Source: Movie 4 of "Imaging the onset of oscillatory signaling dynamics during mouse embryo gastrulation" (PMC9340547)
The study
The authors culture mouse embryos on a light-sheet microscope with medium perfusion, from gastrulation to early somite stages, and follow a reporter of the segmentation clock gene Lfng, a Notch target. They also test what Notch signalling does at these stages.

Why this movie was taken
It is part of the basic description of the reporter in embryos without drug or mutation of the Notch pathway. One living embryo carries LuVeLu (cyan, Venus-based reporter driven by a regulatory sequence of Lfng) and R26-H2BmCherry (red, all nuclei). It is filmed from E6.5 towards E8.5; the printed clock (h:min) runs from 00:00 to 35:15. Three maximum intensity projections are shown: posterior view (top left), left side (top right), distal view (bottom left, computed from the same stack as the posterior view). Scale bar 200 µm. The exact frame interval is not stated for this movie (10-20 min in general). By protocol, oxygen is raised from 6% to 20% on day 7, which affects fluorescent protein maturation.

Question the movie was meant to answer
Where is the Lfng reporter active in the embryo, and how, if at all, does its activity change in space and time?

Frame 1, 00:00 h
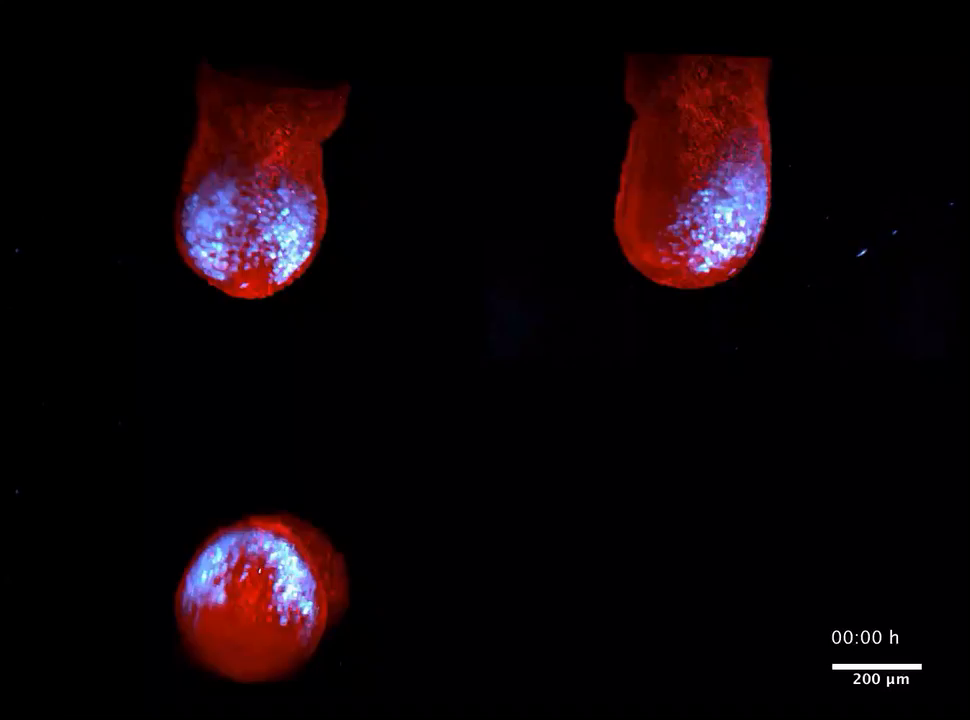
This mouse embryo is an egg cylinder: an epiblast cup wrapped in visceral endoderm, with extraembryonic tissue above. During gastrulation, epiblast cells at the posterior midline leave the epithelium through the primitive streak and spread anteriorly on both sides as mesodermal wings between epiblast and endoderm. H2B-mCherry marks all nuclei, while LuVeLu reports activity of the Lfng regulatory sequence. In later presomitic mesoderm, this Notch target is known to cycle about every two hours, and LuVeLu's Venus is destabilised so that it can follow such changes. The movie asks where the reporter is active before somites exist, and whether its activity pulses or simply shifts as the mesoderm expands.

Gastrulation is probably well under way: reporter-positive cells fill the posterior and lateral embryonic region as two flanks, joined proximally at the posterior side, whereas the anterior side, distal tip and most extraembryonic tissue lack obvious signal. The distal midline between the flanks is also largely negative. This pattern fits streak-derived mesodermal wings, although projections cannot assign the tissue layer. Neighbouring cells differ strongly in brightness, so reporter level is heterogeneous, perhaps because cells differ in Notch activity or time since ingression. One frame cannot reveal oscillation.

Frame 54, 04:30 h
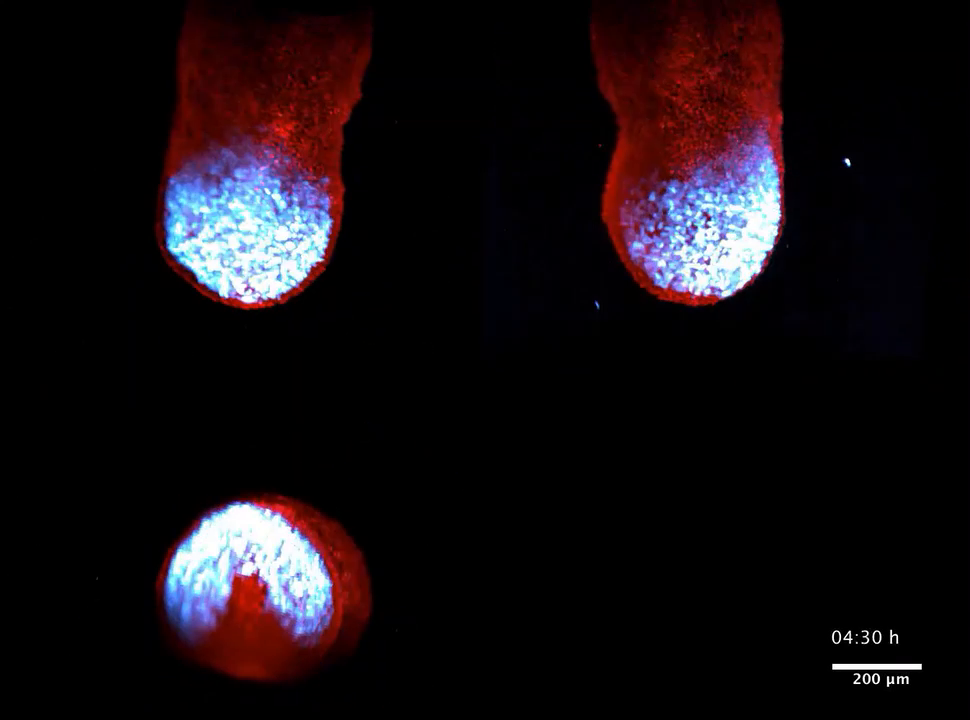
The primitive streak is probably lengthening toward the distal tip while mesoderm keeps spreading from it, as the reporter-positive domain grows in both directions. The negative distal gap in the posterior midline fills progressively and is nearly closed by about 03:00. The lateral flanks advance until they approach the anterior side, while the embryonic cup widens by about a fifth. Cells could be entering these areas or switching the reporter on in place; single cells cannot be tracked here to decide. A negative midline notch persists ahead of the arch, probably over the anterior streak or emerging axial midline, and the anterior midline also stays negative.

LuVeLu strengthens too: its area in the posterior view roughly doubles and its cells brighten steadily, already by 03:15, so Lfng-driven transcription is probably rising. The sharp step at 04:15 should not be read as a burst. H2B-mCherry in extraembryonic tissue dims by about a third at 03:30 and returns in that same step, so light reaching both markers was reduced and then restored. Apart from this shared dip, no domain-wide fall and recovery is evident, so this looks like expansion with rising signal; asynchronous pulses in single cells remain possible.

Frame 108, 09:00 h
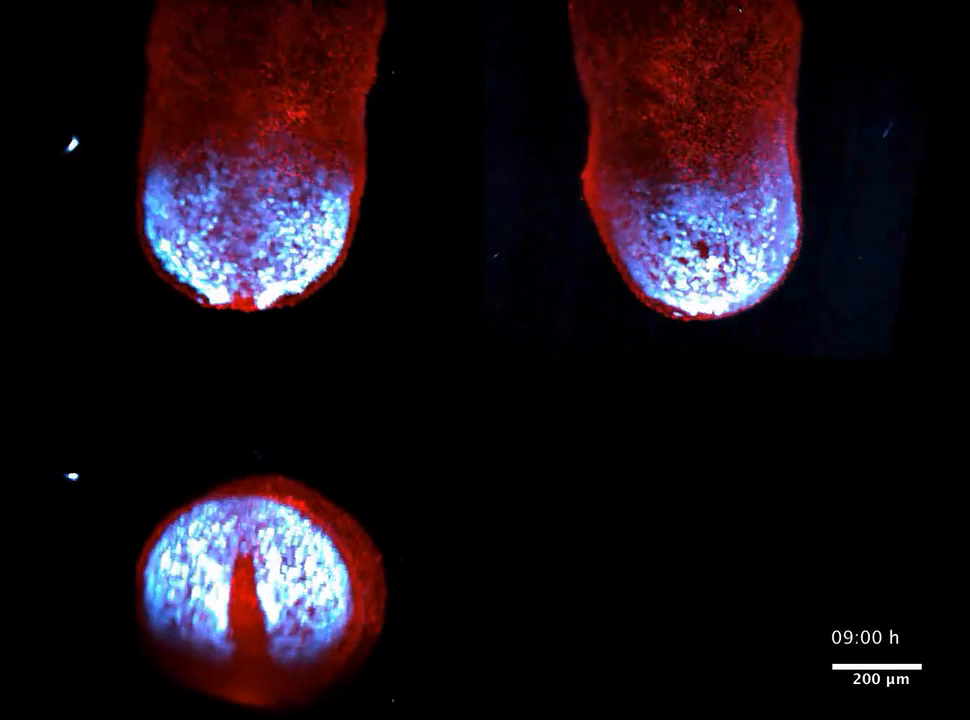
The embryo now separates its reporter-positive territory into two flanks, as LuVeLu falls along the posterior midline and remains high laterally and distally. Until about 06:45 the signal is still strong or rising; by 07:30 the posterior midline is dimming, and by 09:00 nuclear H2B-mCherry dominates there. This regional loss argues against bleaching or display scaling alone. Cells in and near the primitive streak are probably lowering Lfng transcription, letting unstable Venus decay, while neighbouring mesoderm keeps it; exchange of cells through the streak could contribute.

Distally, the negative notch becomes a long, narrow strip with bright cells along both edges, and the gap at the distal tip that had filled reopens. The strip is probably the node region and emerging axial midline, flanked by prospective paraxial mesoderm, though projections cannot confirm this. The embryo also widens.

This is the first clear regional rise and fall. With no second rise yet, it could be a first pulse or lasting repatterning.

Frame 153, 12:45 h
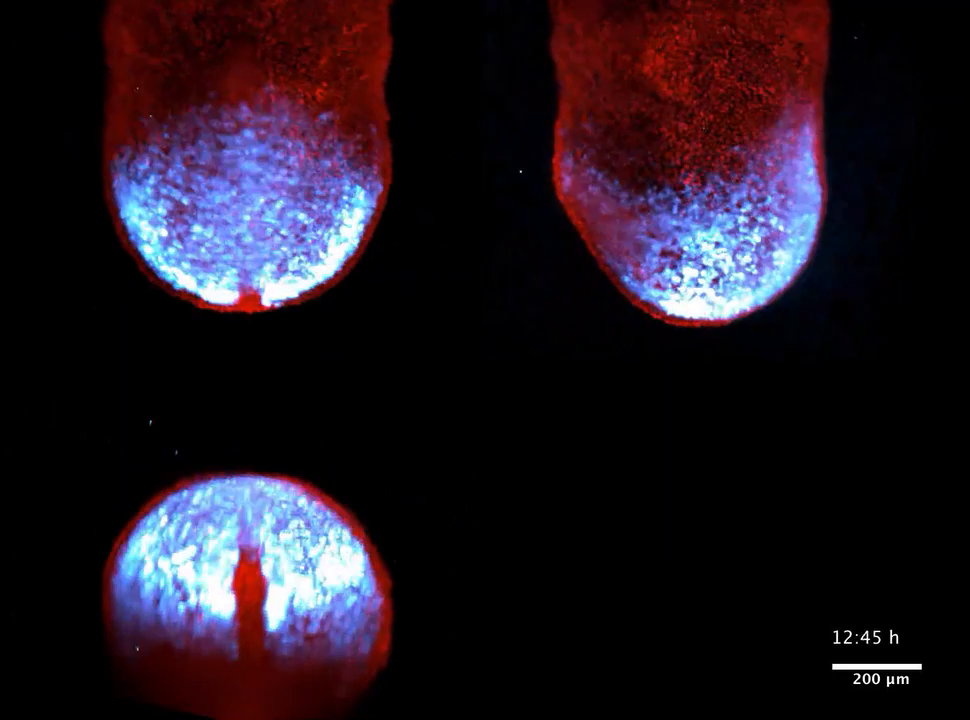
The embryo first lets LuVeLu fall for hours, then regains it abruptly. From 09:00 to about 12:00 the reporter fades further along the posterior midline and also in the flanks, lasting longest in cells bordering the negative axial strip. The decline pauses around 10:00, when midline and flanks brighten slightly while H2B-mCherry does not; this may be a first, faint oscillation, and another LuVeLu embryo of this study also shows a faint rise about four hours after its early peak. Between 12:00 and 12:15 the signal turns upward nearly everywhere in the territory. By 12:45 the flanks are bright again, and LuVeLu refills the posterior midline and extends farther proximally along the posterior side.

H2B-mCherry in reporter-free tissue stays level, so general illumination is not the cause. Cells in and around the streak are probably reactivating Lfng transcription, but the size and near-synchrony of the jump are suspicious: the midline gains about fourfold in 45 minutes, whereas comparable LuVeLu embryos of this study rise only weakly at this phase. GFP-family proteins need oxygen to mature (PMC3488000), so the oxygen increase, if it fell here, probably amplified the rise, although a change in Venus detection is also possible. The interval between the early high and this one therefore cannot be taken as a clock period.

The embryonic region widens by about a quarter, while the axial strip and anterior side remain largely negative.

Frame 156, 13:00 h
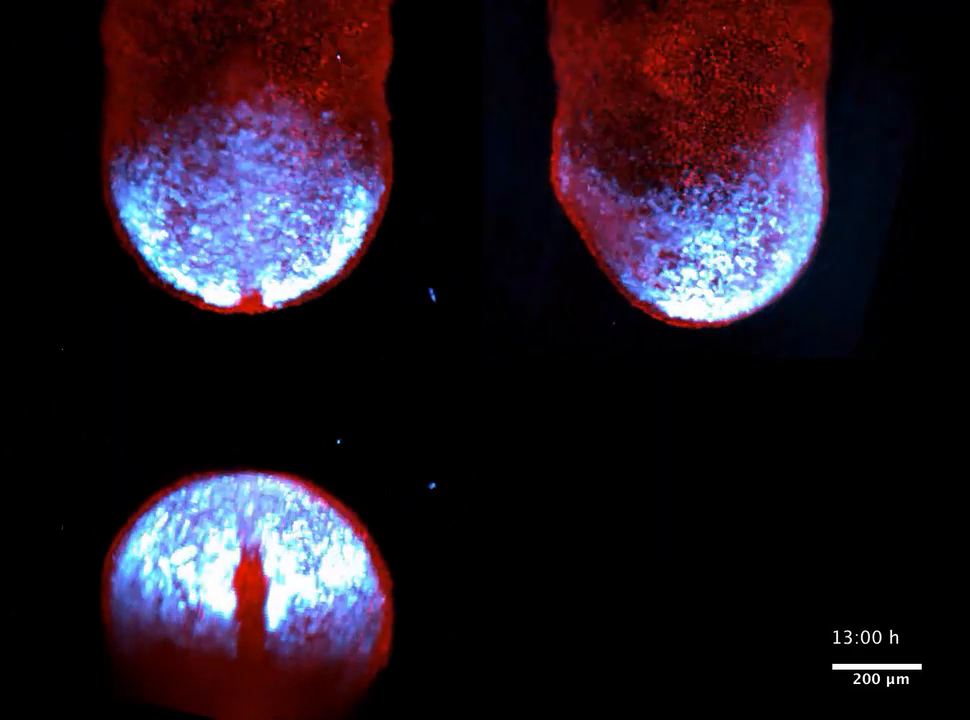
The embryo is still gaining LuVeLu, but the steep part of the rise is ending. Over these 15 minutes, more cells in both flanks become saturated, especially beside the axial strip and farther out toward the posterior-lateral side. The same bright clusters remain recognisable in nearly the same places, so cells are mostly gaining reporter where they sit; migration or new ingression is unlikely to explain so quick a change. H2B-mCherry in reporter-free tissue barely changes, so general illumination is not the reason. Venus from recent Lfng-driven transcription is probably still accumulating and maturing, and more oxygen could make that maturation more complete.

The posterior midline changes little and stays dimmer than the flanks, so the streak region holds reporter at a lower level. The axial strip remains negative with sharp edges, and the reporter's anterior limits do not visibly move. The response is therefore intensifying within an established territory, and its peak cannot yet be placed.

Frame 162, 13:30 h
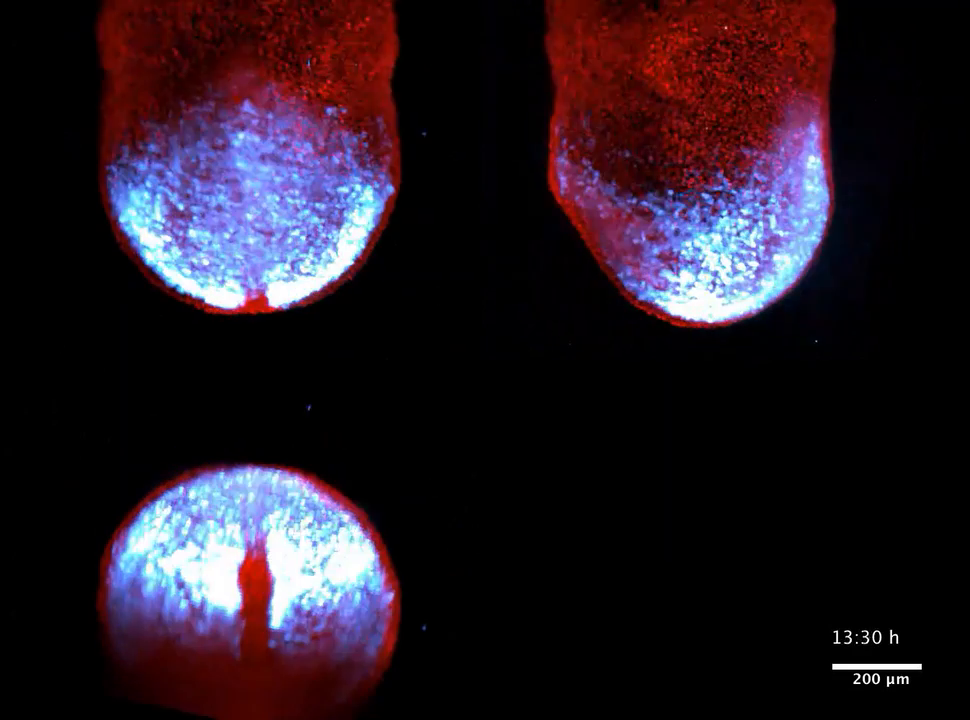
The embryo holds its LuVeLu increase near a high plateau, with the main new signal appearing at the proximal posterior midline. Cells beside the axial strip stay saturated and the rest of the flanks remain about as bright as before, while a band along the proximal posterior midline grows more distinct. Cells of the streak region, or mesoderm just leaving it, are therefore probably still accumulating Venus. They may be lagging behind the flanks or beginning a phase of their own; projections cannot separate these tissue layers, and this interval is too short to decide.

A brief LuVeLu loss on one side at 13:15 is not a Notch response, because H2B-mCherry drops sharply there too and both recover by 13:30, so light was probably blocked on that side.

The axial strip stays negative and the anterior limits hold. The embryo widens by about 3% in half an hour, the same steady rate as in the hours before, so ordinary growth and cavity expansion explain it.

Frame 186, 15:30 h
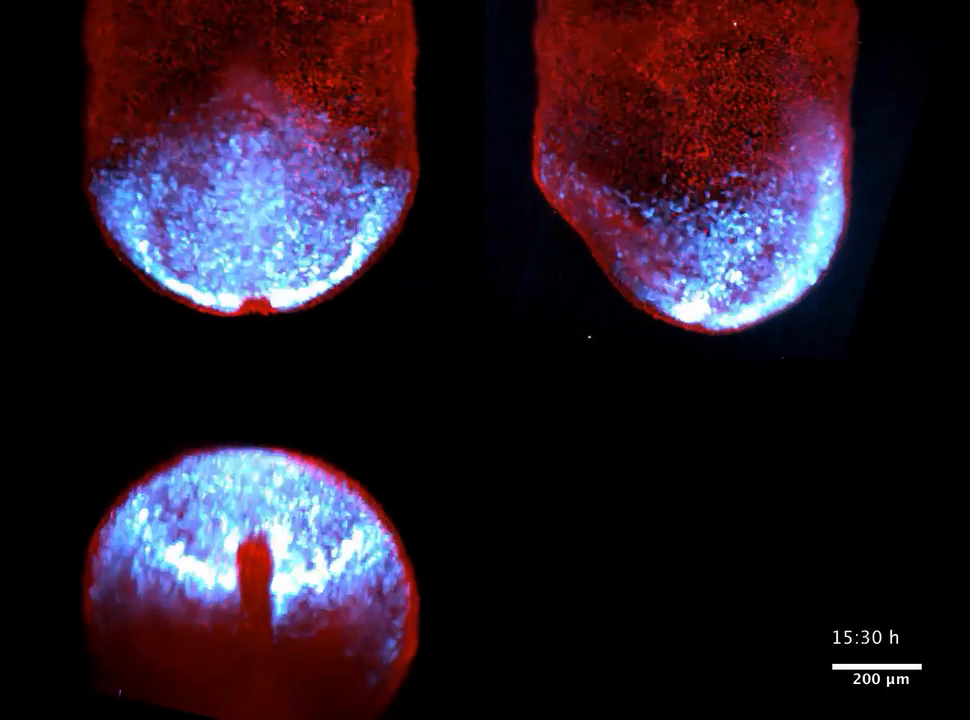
The embryo now seems to pass Lfng activity through its mesoderm as a travelling phase: the older anterior pulse narrows while a new one rises posteriorly. The broad, saturated blocks beside the axial strip fade first on their posterior sides, leaving two thin anterior bands by 14:30 to 15:00. LuVeLu meanwhile rises along the proximal posterior midline from about 13:45, is strong there by 14:30, and then spreads distally and laterally, refilling the dimmed tissue by 15:30. H2B-mCherry stays level throughout, and these opposite changes in neighbouring regions cannot be explained by oxygen-driven maturation or display scaling alone.

Cells probably silence the reporter and lose unstable Venus at staggered times, rather than carrying the signal by moving. Similar posterior-to-anterior narrowing waves are known from the later presomitic mesoderm. The posterior midline is therefore starting a new cycle. Its highs near 13:00 and about 15:00 suggest a period of 2 to 2.5 hours, although the first was probably exaggerated by the oxygen change.

The embryo widens by about a tenth, while the axial strip stays negative, outside this oscillating territory.

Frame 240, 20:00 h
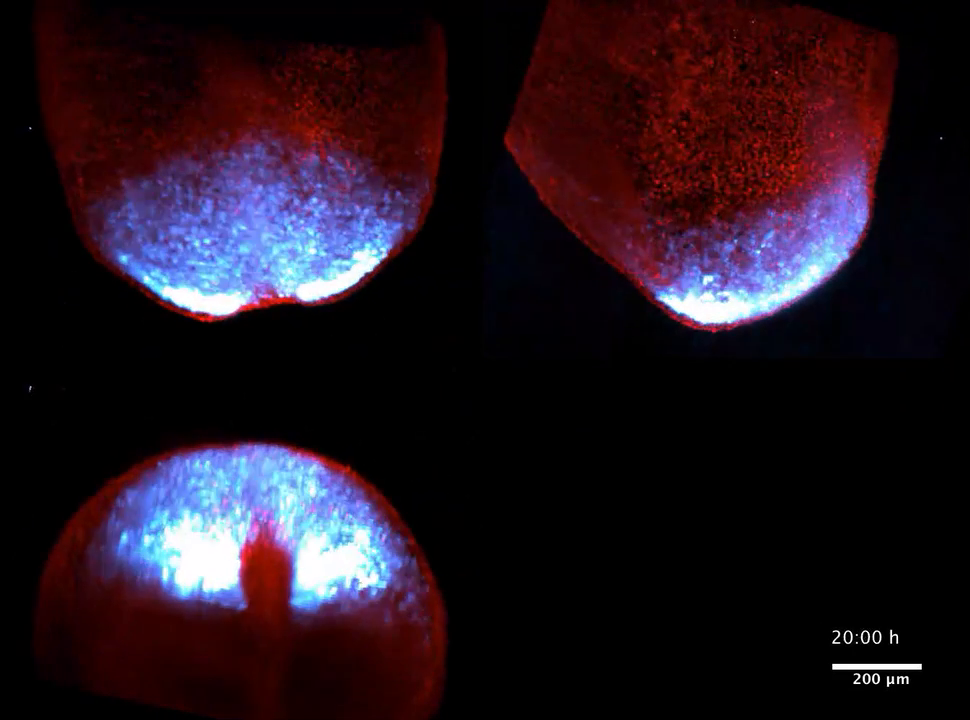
The mesoderm keeps cycling its Lfng reporter, and a rhythm can now be read. After refilling from 15:30, the flanks beside the axial strip saturate most broadly around 16:00, shrink to anterior bands by 17:00 to 17:45, form broad bright blocks again around 19:00 to 19:30, and begin to dim posteriorly by 20:00. The posterior flanks peak earlier, near 15:45, 18:00 and again about 20:00, and the posterior midline is strongest near 17:30, weak by 18:45 and rising again at 20:00. Successive highs are therefore about 2.3 to 2.5 hours apart, with more anterior cells lagging behind posterior ones. This supports staggered transcription with rapid Venus loss; oxygen-driven maturation would not produce such opposed changes.

The oscillating territory also becomes more restricted. LuVeLu fades in anterior-lateral cells and the proximal posterior region, concentrating in prospective paraxial mesoderm beside the axial strip. Differentiating cells probably stop expressing it. A sudden step down at 16:45 affects H2B-mCherry as well, so part of the proximal loss is optical, and a changed embryo orientation contributes. The embryo widens by about a fifth and its distal midline indents beneath the still-negative strip, consistent with axial tissue shaping.

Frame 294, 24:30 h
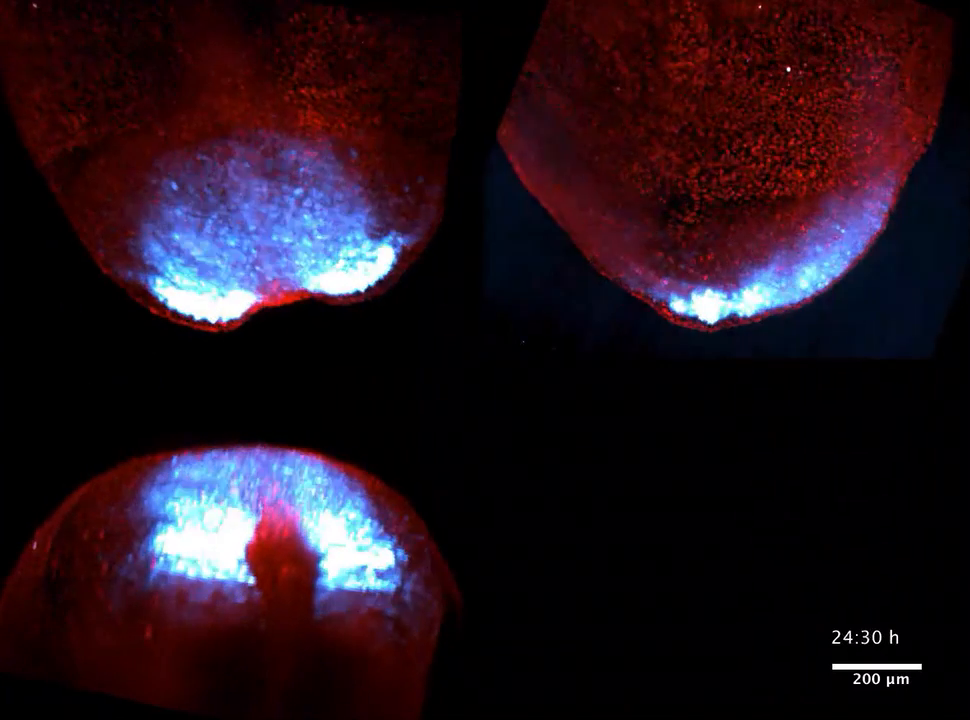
The mesoderm is confining Lfng activity to two paraxial columns while still cycling, and may be starting to segment. LuVeLu fades laterally even as the embryo widens slightly, and by 23:45 each column has a sharp lateral edge. Lateral cells are probably silencing the reporter as they take on lateral fates, although medial convergence could also narrow the domain.

New activity rises posterior to the bright blocks between 20:15 and 21:15 and merges with them into compact blocks by about 22:00. A second rise follows from 22:15 to 23:00; by 23:15 to 23:45 it stands out as a band behind the older blocks, separated from them by a dimmer cleft. Posterior tissue dims by 24:00 and is turning up again at 24:30. Spacing of roughly 2.3 to 2.5 hours matches the earlier rhythm, although saturation hides troughs inside the blocks.

From 23:00 the blocks have straight anterior edges, with only weak LuVeLu beyond, and one side splits into transverse bands by 23:45. These are probably stabilising stripes near the first somite boundaries, but no somite is resolved in H2B-mCherry. The deepening distal groove and broadened posterior end of the negative strip suggest continued shaping of the node and axial midline.

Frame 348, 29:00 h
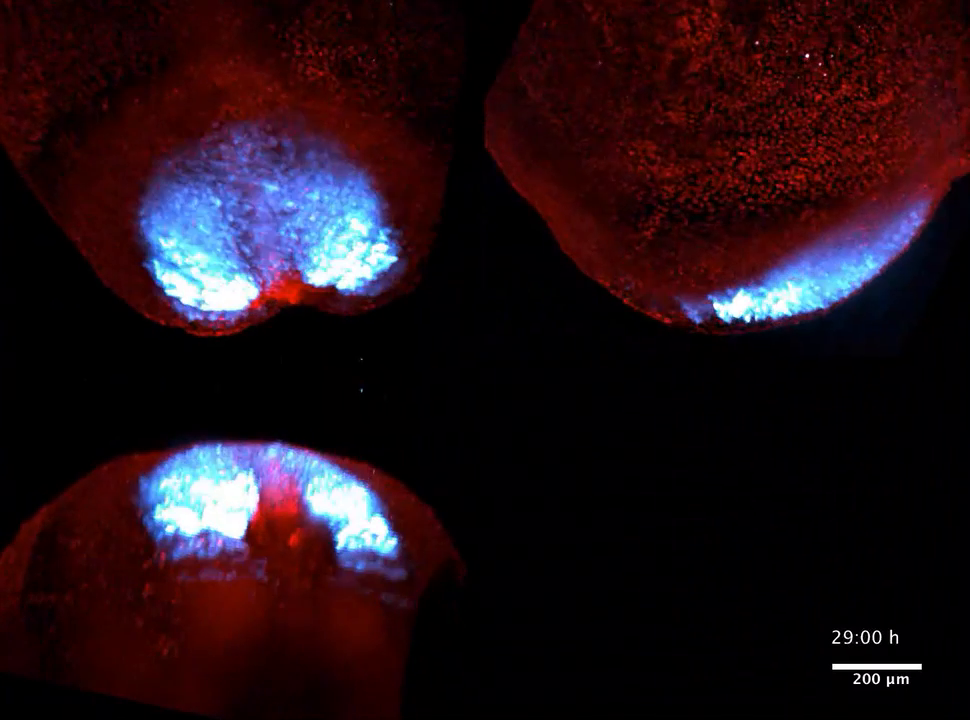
The paraxial mesoderm keeps running Lfng waves while its oscillating zone retreats posteriorly, probably as segmentation proceeds. New LuVeLu activity rises behind the saturated blocks by 25:15, fades there through 26:00 to 26:45 as the blocks narrow anteriorly, then rises again from 27:30, peaks near 28:15 and has nearly joined the blocks by 29:00. H2B-mCherry also dips by about a tenth near 27:00, too little to explain a fall in which most saturated cells are lost. These two posterior peaks are about 3 hours apart, longer than the roughly 2.3 to 2.5 hours between earlier ones. The clock may be slowing, or deteriorating culture conditions may lengthen this cycle; one interval cannot tell.

At the anterior edge, cells leave weak transverse bands in register on both sides of the axial strip, separated by a step from the bright blocks. These are probably residual or stabilised reporter stripes in newly patterned segments; H2B-mCherry still resolves no somite boundary.

The bright domain's anterior limit and the posterior end of the negative axial strip both move posteriorly, which fits axis elongation with node regression, though a change in tilt could contribute. The posterior midline now stays dimmer than the flanks, suggesting that the strongest oscillations lie in presomitic mesoderm.

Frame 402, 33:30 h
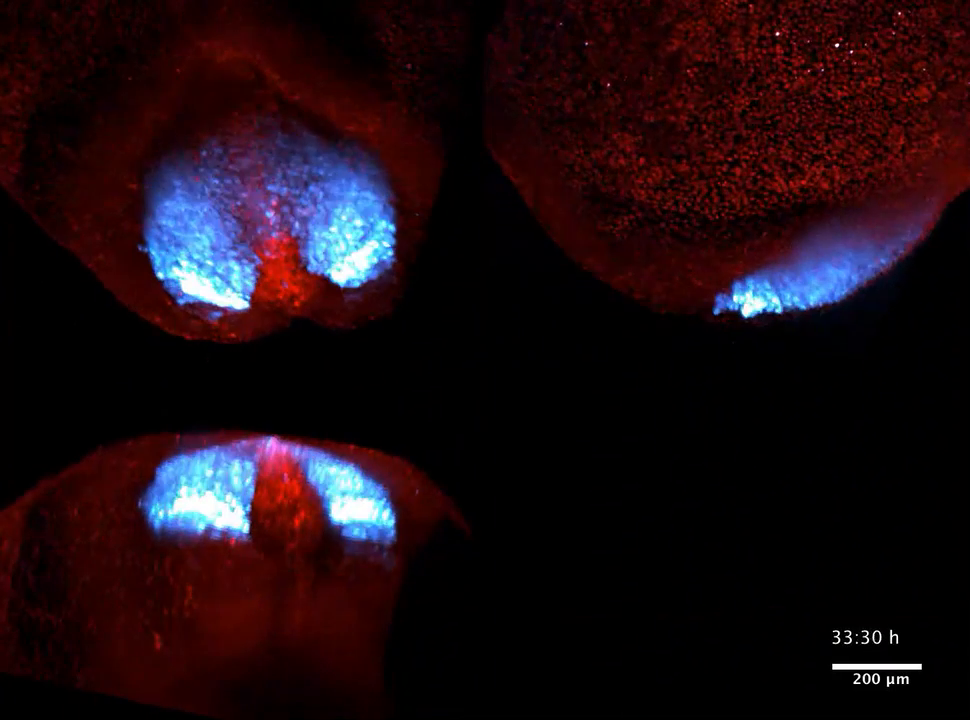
The presomitic mesoderm completes roughly another Lfng cycle while its oscillating zone keeps retreating posteriorly. The broad LuVeLu blocks narrow to anterior bands by 30:30, as tissue behind them dims. Signal then recovers behind the bands, unevenly on the two sides, thickening the blocks around 32:00 to 32:45 before they narrow again by 33:30. The two narrow states about 3 hours apart fit the earlier rhythm, but the posterior contrast is weaker here, so this cycle's timing is less certain. Overall dimming could reflect lower reporter output, bleaching or changed depth.

The anterior cells lose their weak transverse stripes, leaving only a faint fringe ahead of each band, and the domain's anterior limit moves posteriorly. Reporter is probably cleared as cells leave the presomitic mesoderm, although no somite boundary is resolved.

At the midline, the LuVeLu-negative, H2B-mCherry-rich wedge lengthens posteriorly and separates the columns further. This fits node regression and axial midline extension, with local reporter silencing or a change in tilt possibly contributing.

